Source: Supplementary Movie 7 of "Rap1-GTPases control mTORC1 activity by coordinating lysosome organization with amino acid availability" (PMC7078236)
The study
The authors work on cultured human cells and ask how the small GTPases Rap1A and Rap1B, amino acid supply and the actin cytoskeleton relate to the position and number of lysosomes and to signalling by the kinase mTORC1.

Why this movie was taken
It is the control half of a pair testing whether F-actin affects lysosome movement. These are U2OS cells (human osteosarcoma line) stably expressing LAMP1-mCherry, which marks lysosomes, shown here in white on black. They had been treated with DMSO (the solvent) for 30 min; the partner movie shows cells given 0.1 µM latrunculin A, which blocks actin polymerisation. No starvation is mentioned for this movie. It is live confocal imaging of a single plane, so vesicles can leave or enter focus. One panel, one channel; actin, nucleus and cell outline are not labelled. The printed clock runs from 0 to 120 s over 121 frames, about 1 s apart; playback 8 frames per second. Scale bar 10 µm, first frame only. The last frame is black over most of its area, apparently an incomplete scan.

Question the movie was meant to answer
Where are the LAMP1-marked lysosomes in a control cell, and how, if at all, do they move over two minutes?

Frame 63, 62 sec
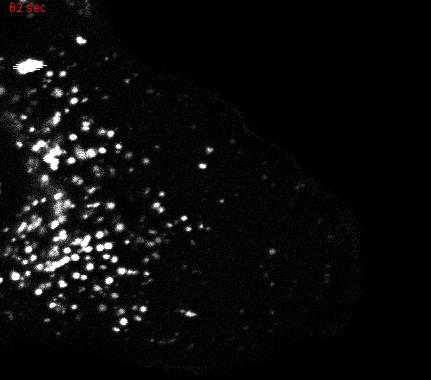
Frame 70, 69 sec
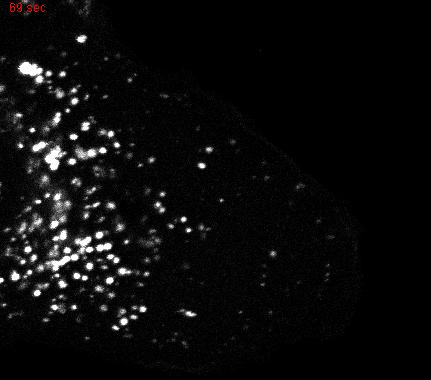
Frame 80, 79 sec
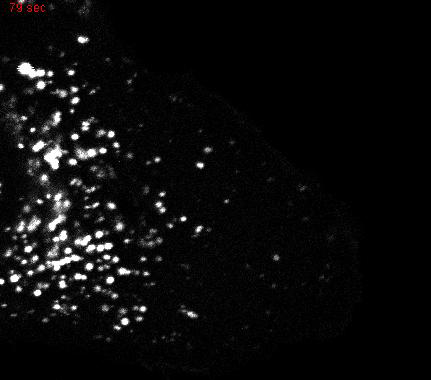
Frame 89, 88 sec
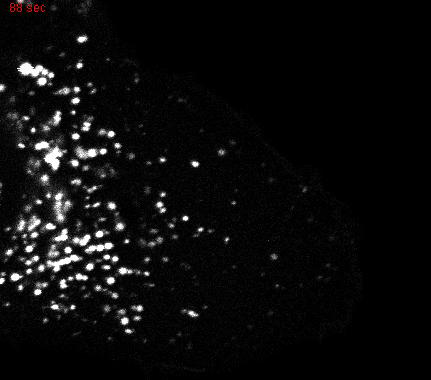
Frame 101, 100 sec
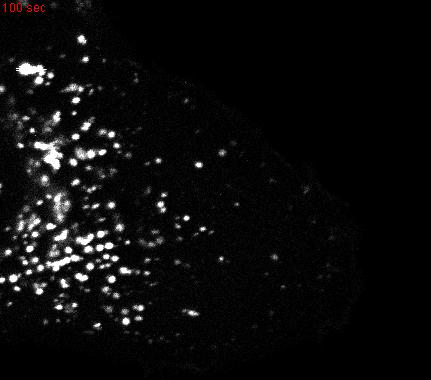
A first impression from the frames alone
Scattered round lysosomes progressively fall into several parallel rows with a shared tilt. Seen: at 0-20 s this region is an irregular field of mostly round vesicles. From about 54 s, and most clearly at 88-111 s, several vesicles and touching pairs lie in three or four short rows with the same slight tilt, stacked roughly 1.3-1.5 µm apart by eye. Small dash-like doublets above them share that orientation. The notes treat one row and one chain singly, not a region-wide ordering that partly dissolves by 114-118 s. Established: lysosomes move on microtubules and can contact stress fibres. Inference: the vesicles may be recruited to a bundle of parallel microtubules, or corralled between ventral actin cables, with local order rising without net transport. In the latter case latrunculin would abolish the rows, a readout that speed or position would miss.

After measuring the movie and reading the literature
Apparent lysosome rows are mostly one clump
In one control cell, lysosomes that seem to fall into parallel rows were mostly already in place; one elongated clump slowly thins and tilts flatter, and order around it does not clearly exceed what randomly scattered spots give.

The decisive cause test cannot be run: neither microtubules nor actin is labelled in this movie. The order test can be run, and did not exceed chance, though it came close.

In this one control U2OS cell the eye sees rows: around frames 80-112 several lysosomes in the lower interior share a slight upward-right tilt. Most did not move into place. The right-hand pairs and an elongated central clump are already present at frames 4-20. Of 50 vesicles tracked from the start, 36 lasted to frame 105, with a median net shift of about 0.5 µm, although about a tenth of long tracks moved over 1.2 µm. One clump, 1 of 1 measured here, changes clearly: its length stays near 5 µm while its width falls from 14.2 to 7.5 px and its angle from 25° to 13.5°. Whether side members left focus or moved into line cannot be told from one plane.

Regional order was tested four ways. Nearest-neighbour direction rose briefly to 0.17. Row projection beat random placement over all angles in 0 of 20 sampled frames; within 5-25° it did in 2 of 20. Autocorrelation order rose from 0.15 to 0.34, but random placements give about 0.30. With the clump masked, the oriented-line score peaked at 0.19 in frames 81-90 and returned to 0.07; matched masked controls put the 95% limit at 0.20-0.23, p 0.055-0.125, before correcting for a region and time picked by eye. Changes as large occur in 60% of windows in this movie and 27-77% in three others, though peak order as high is rarer, 13-40%.

Against my reading: the hump has the timing the reader described, and simulated insertion of three or four short rows gives scores of only 0.18-0.22. A few weak rows therefore cannot be excluded. A steady spot elongation near the same tilt flatters the pattern without explaining its change.

The mechanisms remain untested. The latrunculin cell also contains an aligned pair and a longer broken chain, but it is one sparser cell and the paper's LatA images still show stress fibres, so it does not decide the actin version. Motion is anisotropic at -2°, not 17°, and could include jitter.

The paper uses this cell for lysosome mobility; the passages and Figures 4, S11 and S12 do not show row order. The nearest paper opened, PMC5482975, already describes lysosomes meeting on microtubules. I judge the region-wide ordering not real as a finding; what remains is one clump sharpening into a chain.

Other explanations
1. A small local alignment along a few parallel microtubules (about 0.15). For: masked hump; long-lag motion anisotropic, 0.44 at -2°, and lysosomes move on microtubules (established). Against: motion axis is about 20° off the rows, the upper region shows similar anisotropy (0.41 at -16°), line jitter or residual drift may add horizontal motion, no microtubule label.
2. Corralling by ventral actin cables (about 0.05). Untested. The latrunculin cell has an aligned pair at 29-37°, part of a longer broken line near frames 60-64, but this is weak evidence against: it is one sparser cell, and Supplementary Fig. 12b,d shows stress fibres still visible in LatA-treated cells, so the drug pair cannot decide it.
3. Optical or scan distortion as sole cause (about 0.05). For: spot elongation about 0.1 in Movies 7 and 8, only 0.01-0.02 in Movies 4 and 13. Against: nearly constant in time (0.11-0.15 in the region), so it cannot narrow or turn the clump. It contributes to the look.

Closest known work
Nearest: PMC5482975 (opened by passages): endolysosomes move on microtubules, pause at crossings, collide with and pass others. Same: lysosomes close together on shared tracks. Differs: correlative microtubule imaging, no rows or regional order.
PMC3908945 (opened by passages): LAMP1 lysosomes mix diffusion and microtubule runs; no spatial alignment.
PMC5379943 (opened by passages): PLEKHM1/Arl8b clustering of LAMP1 compartments; clusters, not rows.
PMC9282722 (opened by passages): lysosome position relative to mitochondria; no orientation in the passages read.
Left as new: nothing established. Only an unproven, transient local alignment would be unreported, and ten title/abstract searches are a weak negative.

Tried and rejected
Autocorrelation order alone looked convincing (0.15 to 0.34, visible stripes), but random placements give about 0.3 and the metric hardly separates injected rows. Nearest-neighbour order has low power and is not used alone. The unmasked control for the masked score was replaced by a matched masked one. Latrunculin as a decisive test was dropped, since stress fibres remain in the paper's own LatA images. Duplicate frames and large drift rejected; optics as sole cause rejected. The first sheets do give the impression of rows at frames 80-112.

